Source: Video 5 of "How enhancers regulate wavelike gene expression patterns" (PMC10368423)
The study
The authors look for enhancers of early patterning genes in the flour beetle Tribolium castaneum and follow their activity in fixed and live embryos with an MS2-MCP reporter. runB is a candidate enhancer from the locus of the pair-rule gene runt.

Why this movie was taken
It is a computationally processed version of a live recording of one runB>MS2-yellow; aTub>MCP-mEmerald embryo, at the blastoderm stage. MCP-mEmerald gathers where MS2 reporter RNA is being transcribed. Nuclei were segmented from maximum projections and tracked, and are drawn in gray. Green: detected MS2-mEmerald signal (new transcription). Red: estimated accumulated reporter mRNA per nucleus, from a moving average of MS2 signal over time (10 frames), so it is calculated and not a second fluorophore. Single panel, posterior to the right. Eggs from a 3 h collection were kept 14 h at 24 °C, then imaged at 21 °C, 41 planes every 3 min for about 6 h (63x). No clock or scale bar is visible in the two frames seen; the interval between displayed frames is uncertain.

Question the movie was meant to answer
Where and when along the embryo is the runB reporter active, and does its distribution or strength change over time?

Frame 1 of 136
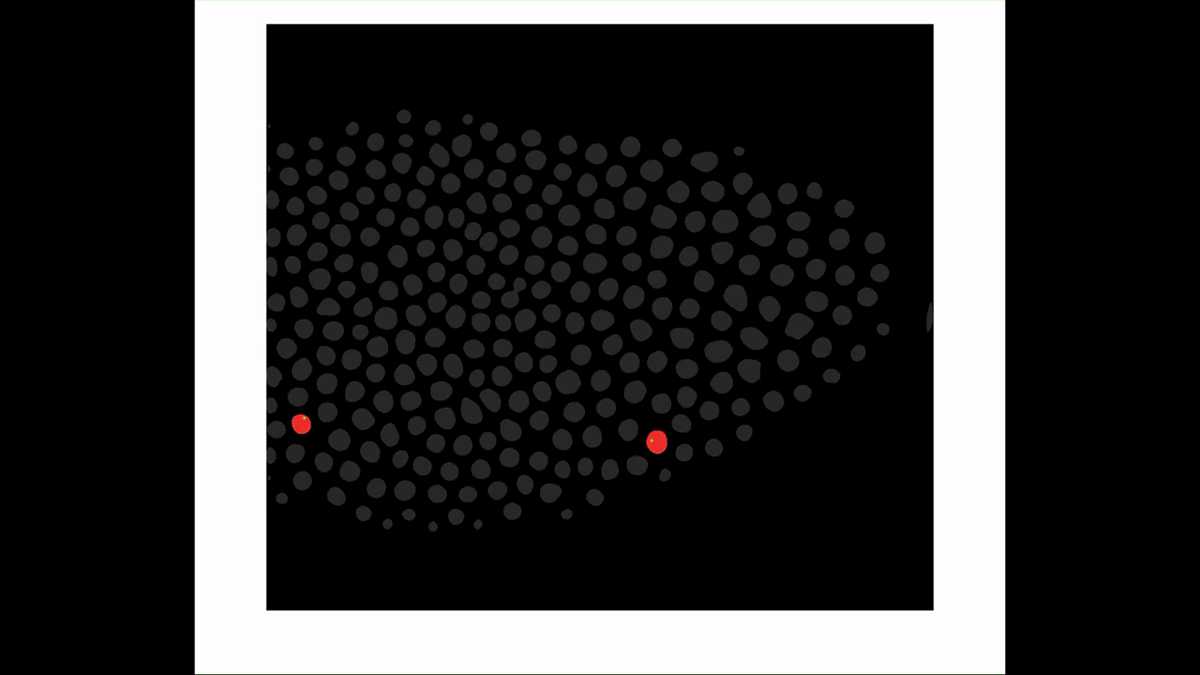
The Tribolium blastoderm is a single layer of nuclei at the surface of the yolk, and this one is still nearly silent for runB. In other work on this beetle, the pair-rule genes runt, even-skipped and odd-skipped regulate one another in a circuit that oscillates in posterior cells. Staggered timing along the axis makes expression sweep anteriorly as waves that settle into stripes, paced by a posterior gradient of Wnt and Caudal activity. An enhancer such as runB would read transcription factors in each nucleus and switch the promoter on or off.

Here runB drives an MS2-yellow reporter, whose nascent RNA hairpins bind MCP-mEmerald, so a spot marks a transcribing locus. The calculated mRNA estimate gives a short memory of that activity, without measuring mRNA directly. Together they test whether runB activity is fixed in place or moves and changes strength.

Only two of the few hundred segmented nuclei contain a spot, one far from the posterior pole and one in the posterior half. Their neighbours are silent, so there is no stripe or posterior domain yet. These are probably sporadic bursts or false detections. Each nucleus's high mRNA estimate has almost no history behind it, so it does not show sustained expression.

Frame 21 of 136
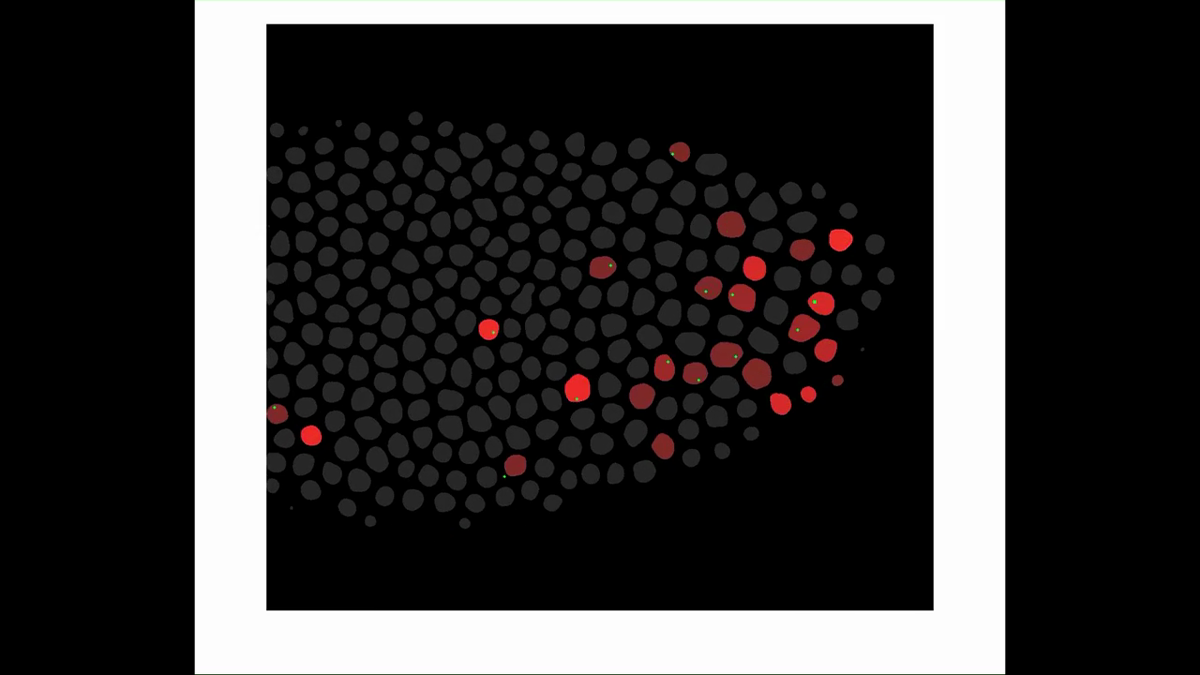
The posterior blastoderm is now switching on runB, one nucleus at a time. About 25 nuclei carry an mRNA estimate, most of them in the posterior half. The first recruits lay near the pole on one flank, then others followed on the opposite flank, and the region between filled in last while recruitment also spread anteriorly. Nuclei at the very tip remain silent.

Silent and active nuclei are intermingled, and only about half of the marked nuclei have a spot. Promoters therefore probably fire in bursts: activators raise each nucleus's chance of firing without synchronising neighbours. Posterior inputs such as Caudal or Wnt could provide this bias, but are not shown here. Missed weak spots could also contribute to the patchiness.

The clustering makes false detection an unlikely explanation for the posterior signal as a whole, although the few anterior nuclei remain ambiguous. This is the onset of a broad domain. The anterior spread could be the start of a wave or simply later activation there, since the posterior has not cleared.

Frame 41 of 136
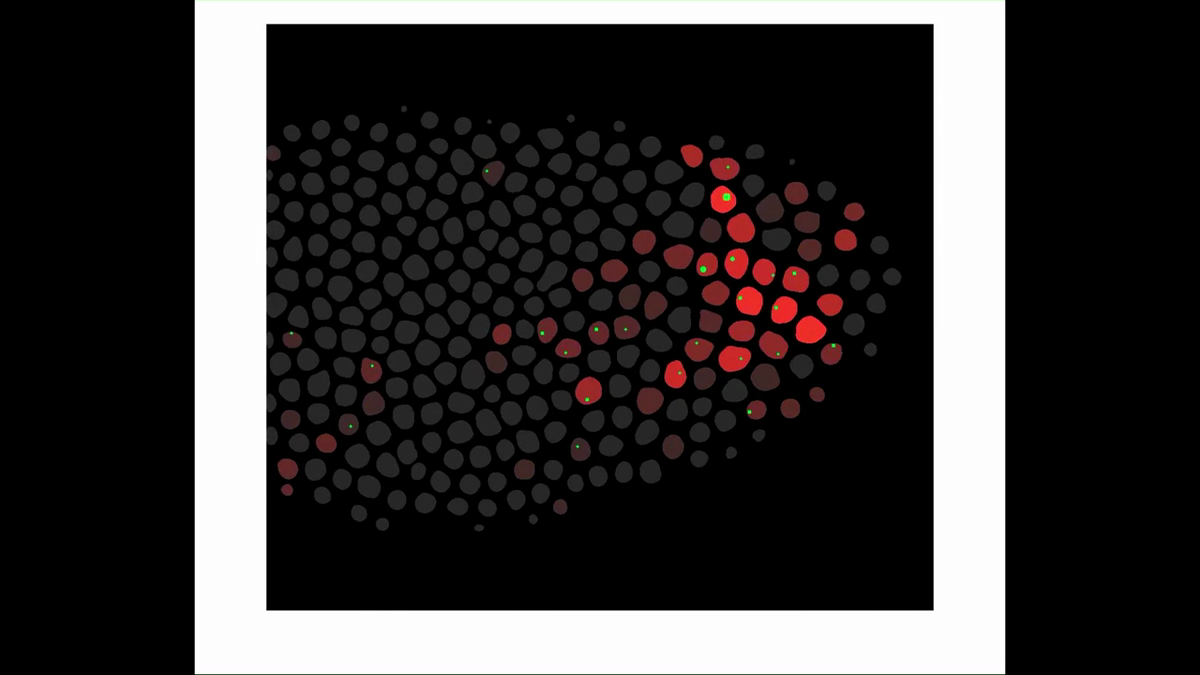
The posterior nuclei are consolidating runB activity into a domain, with its strongest part a band crossing the blastoderm several rows in from the still-silent tip. Marked nuclei have roughly doubled to about 60, nuclei with spots have risen from 13 to 24, and several spots are larger, suggesting more polymerases on each active reporter. Nuclei keep nearly the same neighbours, so the band forms by changing transcription, not by nuclei gathering.

Bursting is now better supported: one nucleus in the band held a very large spot and then lost it, while another keeps the highest mRNA estimate after its spot disappeared.

Weaker recruits extend anteriorly, many with spots, while early isolated nuclei and those on one posterior flank have dimmed. The estimate is shown relative to the strongest nucleus at each moment, so early nuclei fade partly because the band now outshines them. Eight to ten nuclei in the posterior quarter still fire at each time point late in this interval, so the posterior has not begun to clear. Activators rising as repressors pattern the edges would probably explain the band; a travelling wave is not yet established.

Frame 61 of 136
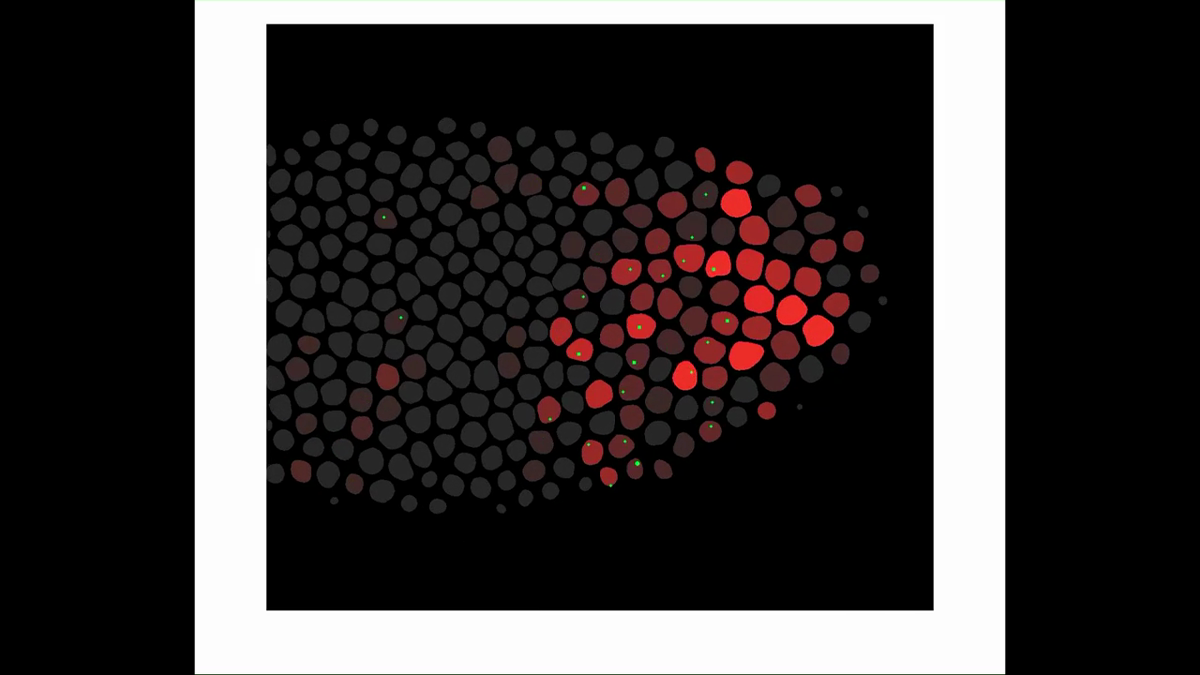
The posterior nuclei are now shutting runB off while nuclei anterior to them switch it on, so the active zone is travelling across the tissue. Firing first peaks: about 39 nuclei hold a spot near frame 49, up from 24, because nuclei just anterior to the band start firing while the band is still active. The band's posterior nuclei then lose their spots within a few time points. The posterior quarter goes from 13 firing nuclei at frame 45 to 7 at frame 53 and none at frame 61, while firing in the zone just anterior roughly triples between frames 41 and 61. Now the strongest nuclei carry a high mRNA estimate but no spot, while spots lie at the band's anterior edge, several rows further anterior and along one flank.

Nuclei keep their neighbours and drift posteriorly by about half a nuclear spacing, against the wave, so the shift comes from changing transcription rather than cell movement. This strengthens the case for a wave that frame 41 left open. Bursting alone would not silence so many band nuclei together.

Each nucleus probably passes through an on-then-off sequence, later in more anterior positions, perhaps as a pair-rule repressor rises behind the activators. A single pulse would look the same so far; posterior reactivation would point to oscillation.

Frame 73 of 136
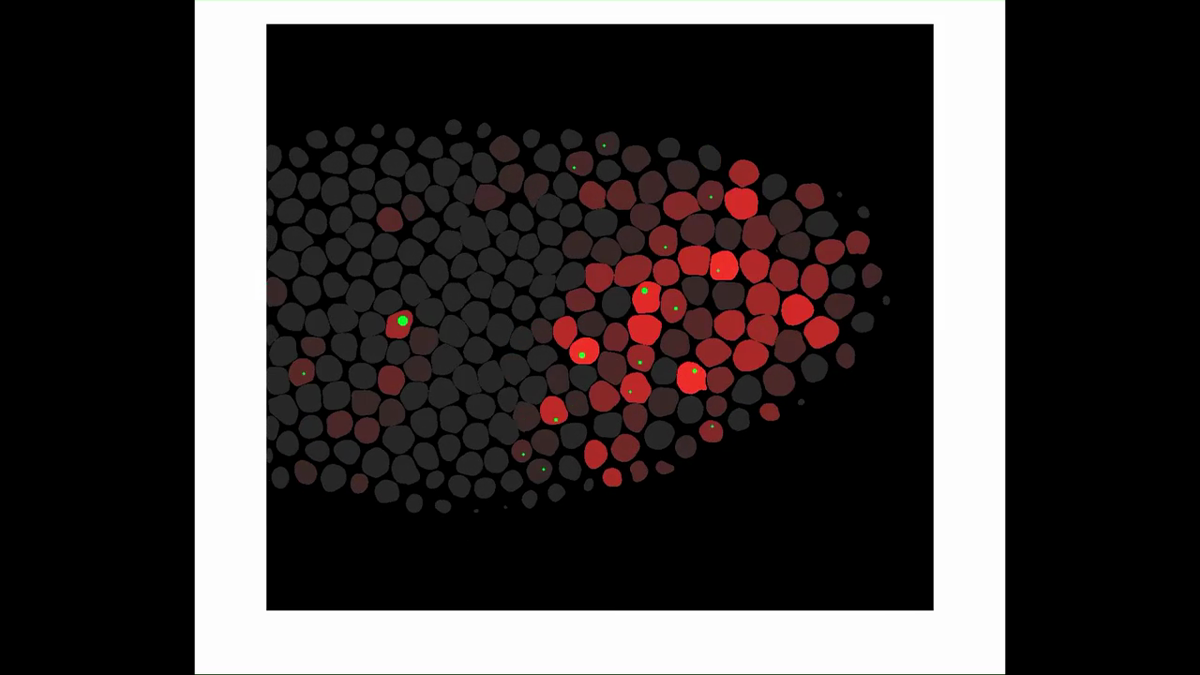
The posterior nuclei stay off while nuclei near the domain's anterior edge build up runB output, so the wave continues, with only a modest further advance. The strongest nuclei near the tip have no spots, and their mRNA estimates are starting to fade. Farther anterior, one nucleus fires throughout and its spot grows, and another starts firing and strengthens; both now have high estimates. New weak spots on both flanks lie slightly farther anterior.

Shutdown is not all-or-none: two strong nuclei in the band's middle lost their spots and then regained them, suggesting that repression first lowers burst frequency. No new posterior domain has appeared, so oscillation remains untested.

An isolated far-anterior nucleus lost its small spot and then refired with a very large one. The same punctum is bright in the unprocessed recording of this embryo, so this is strong sporadic firing rather than a false detection.

Nuclei are drawn larger and more crowded, but in the unprocessed recording they do not grow; their MCP-mEmerald signal dims instead. The enlargement therefore comes from the outlines and is no sign of swelling before division.

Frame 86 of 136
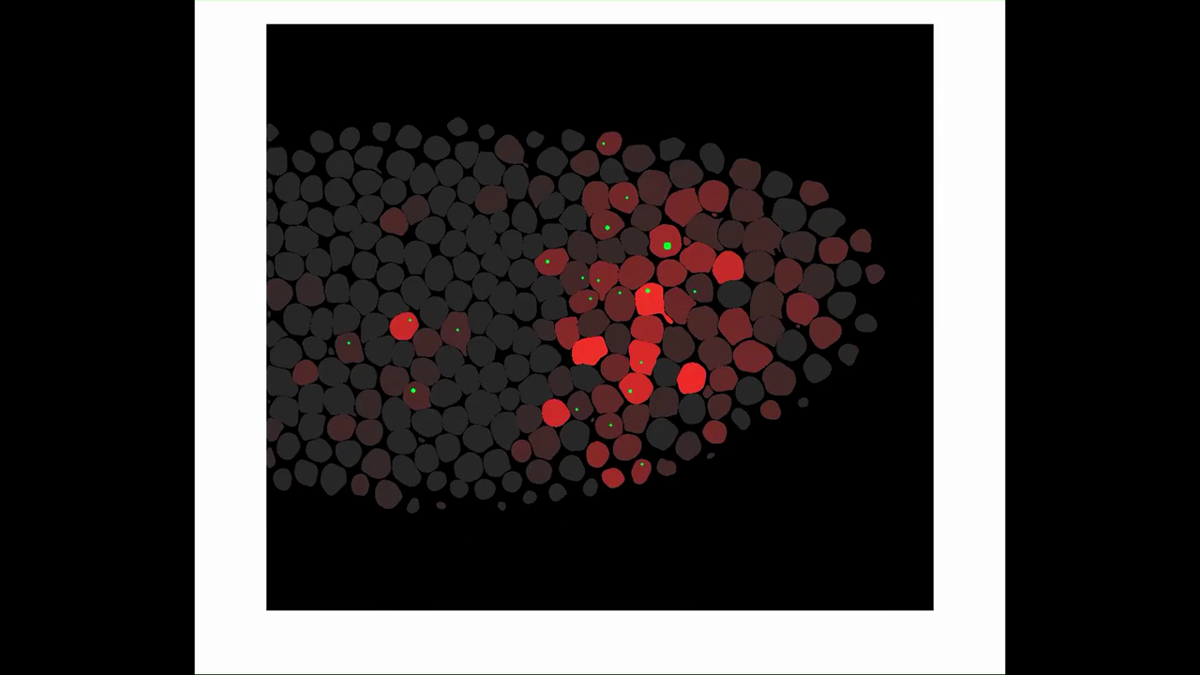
The posterior nuclei are finishing their shutdown while nuclei farther anterior keep transcribing, so runB activity is narrowing into a stripe across the blastoderm. The posterior limit of firing retreats by about two nuclear rows. Near the tip, mRNA estimates fade with no new spots. The averaging helps set that fading rate, so it does not measure mRNA decay.

Two strong nuclei on the posterior side of the band lose their spots first; two near its anterior edge follow, one after its spot peaks. Meanwhile a cluster of weak spots appears among anterior-edge nuclei. One recruit just ahead of them keeps firing, but the front gains little ground. The wave is probably slowing as repression catches up from behind and activators weaken ahead. Bursting continues: one band nucleus went silent, then refired very strongly.

A few scattered far-anterior nuclei also fire weakly, too sparsely to call a second stripe. There is still no posterior reactivation. The number of nuclei stays near 245 with no division, so mitosis does not explain the posterior silencing.

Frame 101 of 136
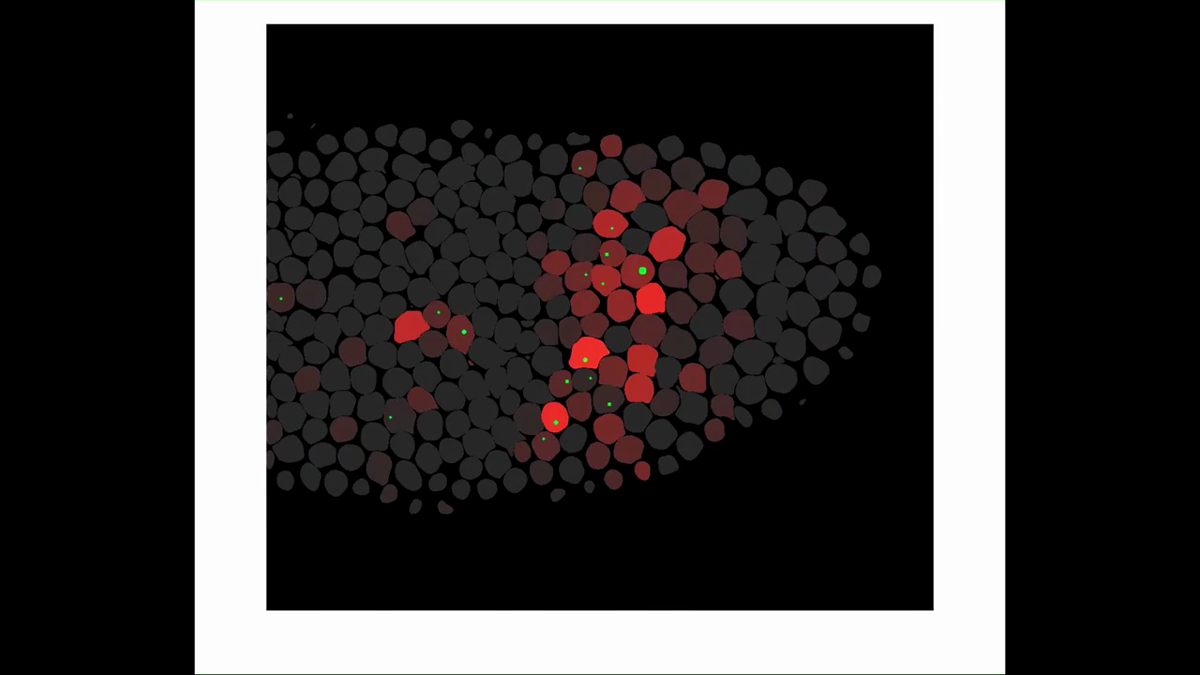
The last mRNA estimates in the posterior nuclei have now lapsed, leaving a stripe a few nuclei wide across the blastoderm. Nuclei at and near the tip had already stopped firing by about frame 61. The averaging holds each spot for about ten time points, so this late fading is the delayed end of that shutdown; it means their promoters stayed quiet, not that mRNA decayed.

Within the stripe, strong nuclei on the posterior side lose their spots and some begin to dim, after only brief, weak firing behind them. Nuclei on the anterior side keep transcribing, but the front barely moves. The stripe therefore narrows mainly from behind, probably because a repressor advances while activator input limits the front.

Two strong anterior-edge nuclei that I read as shutting down have refired and kept their spots, so those losses were pauses between bursts. One mid-stripe nucleus jumped from a weak to a very large spot, so repression there is still incomplete.

A few far-anterior neighbours also fire, still too few for a second stripe. The silent posterior is now a clean background for detecting a second cycle; none has begun.

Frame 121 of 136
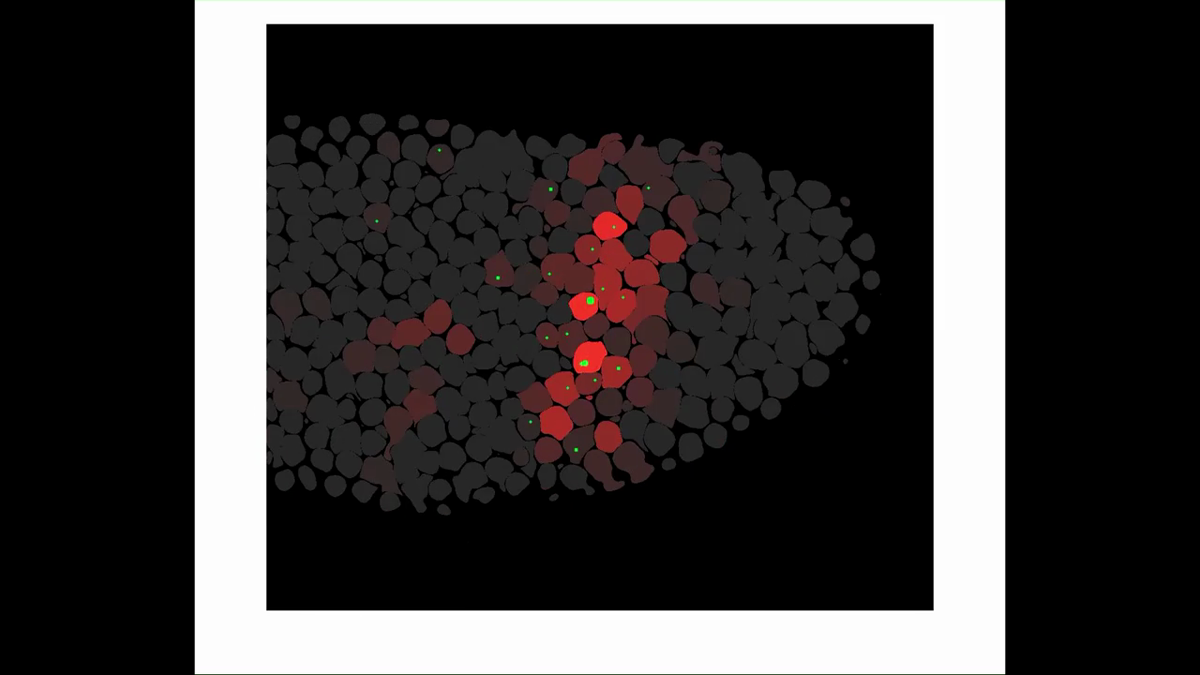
The runB stripe is still being trimmed from behind, while its anterior half now supplies most of the new transcription. Strong nuclei on the stripe's posterior side stay without spots and dim, and the mid-stripe nucleus that had jumped to a very large spot soon lost it, so that was a brief burst. By contrast, one anterior-side nucleus fires throughout with a growing spot, and a nearby neighbour starts strongly partway through and keeps firing. Both now have among the highest mRNA estimates. Such long, strong firing suggests that activators still outweigh repression here.

A few weak spots also appear in nuclei just ahead of the stripe, so the front is creeping forward rather than fully stalled, though these could be isolated bursts. The far-anterior cluster loses its spots and dims, arguing against an emerging second stripe there.

The posterior tip remains silent, so one on-then-off wave is supported and a second cycle is not. Crowded nuclei are partly merged by segmentation, making individual estimates at the flanks less reliable.

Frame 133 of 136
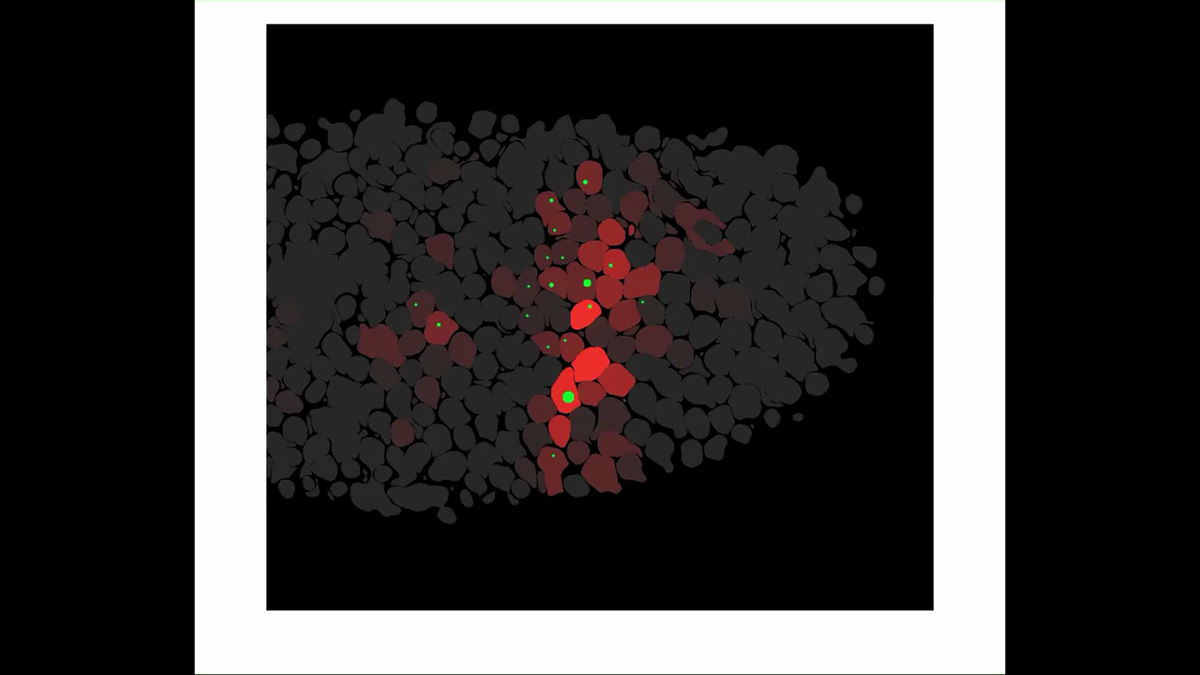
The stripe's anterior nuclei are taking over runB transcription while its posterior side continues to fade. Weak spots recur in a group of nuclei along the anterior margin, most clearly toward one flank, and their mRNA estimates rise slightly. That persistence favours slow forward recruitment over isolated bursts. The posterior-side nuclei dim with few new spots, and the tip stays silent, so there is still no second cycle.

The two strong nuclei I took as evidence of sustained activator dominance soon dropped to small spots, and one then went silent; those were probably long bursts. Two other stripe nuclei ended with large spots, one very large and right beside the silenced nucleus, so neighbours with similar inputs still fire independently.

The far-anterior cluster has resumed weak firing in two nuclei, so its earlier loss of spots was weaker evidence against a second stripe than I said. Nuclear outlines are more irregular and merged, which makes single-nucleus tracking less certain. In the unprocessed recording most nuclei are still round and separate while their MCP-mEmerald signal has dimmed, so this is mainly segmentation failing on fainter nuclei rather than tissue rearrangement.

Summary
The runB enhancer reads transcription factors in each blastoderm nucleus and drives bursts of MS2 reporter transcription, reported by MCP-mEmerald spots. The calculated mRNA estimate holds each spot for about ten time points and is shown relative to the strongest nucleus of the moment. The movie holds only 34 time points, each shown for about four frames. They span about 1.7 h if taken every 3 min, or lie about 11 min apart if they cover the 6 h recording, so events are given by frame.

The blastoderm starts nearly silent. By frame 21 posterior nuclei are switching on one by one, and by frame 41 they form a band several rows in from the mostly silent tip. Firing peaks near frame 49. The posterior quarter stops firing by frame 61 while nuclei farther anterior fire; its mRNA estimates lapse only by about frame 101. A stripe remains, narrowing from behind and creeping forward through frame 133. Nuclei keep their neighbours and drift up to about two rows posteriorly, against the wave, so the shift reflects changing transcription rather than migration.

Activators that start the pulse and repressors that follow could explain this, as in the pair-rule circuit known from other work, but neither is shown here. No second posterior cycle appears. In other work even-skipped cycles take about 3 h at 23-24 °C (PMC4199486), so if this movie spans under 2 h none would be expected.

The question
The movie answers where and when in sequence clearly, elapsed time poorly, and strength partly. runB is active mainly in the posterior part of the imaged region, from before frame 21 to the end. The median firing position moves about four nuclear rows anteriorly between frames 41 and 57, then only about three more by frame 133. Across 91 nuclei that fired at least twice, more anterior nuclei fire later (rank correlation about -0.8). This supports one anteriorly moving on-then-off wave. Nuclei with spots rise from 2 to about 39 at frame 49, then fall to 16-20 from frame 90, so firing roughly halves as it relocates. Dimming MCP-mEmerald signal may hide some late spots. Absolute mRNA is not measured, one embryo is shown, late nuclei merge in segmentation, and repeated cycling remains untested.

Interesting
1. Neighbouring nuclei fire independently. At frame 133 one has a very large spot beside a strong but silent one, and others paused and refired. Inputs probably set burst probability, not timing. Confidence is fairly high, though missed weak spots contribute. Two-allele imaging with differently tagged reporters would separate intrinsic bursting from differing inputs.

2. The posterior edge of firing moves about four nuclear rows between frames 73 and 133, the anterior edge less than one. Separate inputs may control the two edges: a repressor behind and limited activator ahead. Confidence is high for the asymmetry, low for the cause. Imaging candidate regulators alongside runB, knocking them down by RNAi, or mutating their binding sites would test this.

3. A small group near the anterior limit of the imaged region fires intermittently, with a very large spot at frame 73, also present in the unprocessed recording, and weaker ones at frames 101 and 133. It could be leaky activity or a faint earlier stripe. Confidence is fairly high that firing is real, low about its meaning. More embryos, plus co-staining for endogenous runt and the reporter, would distinguish these.

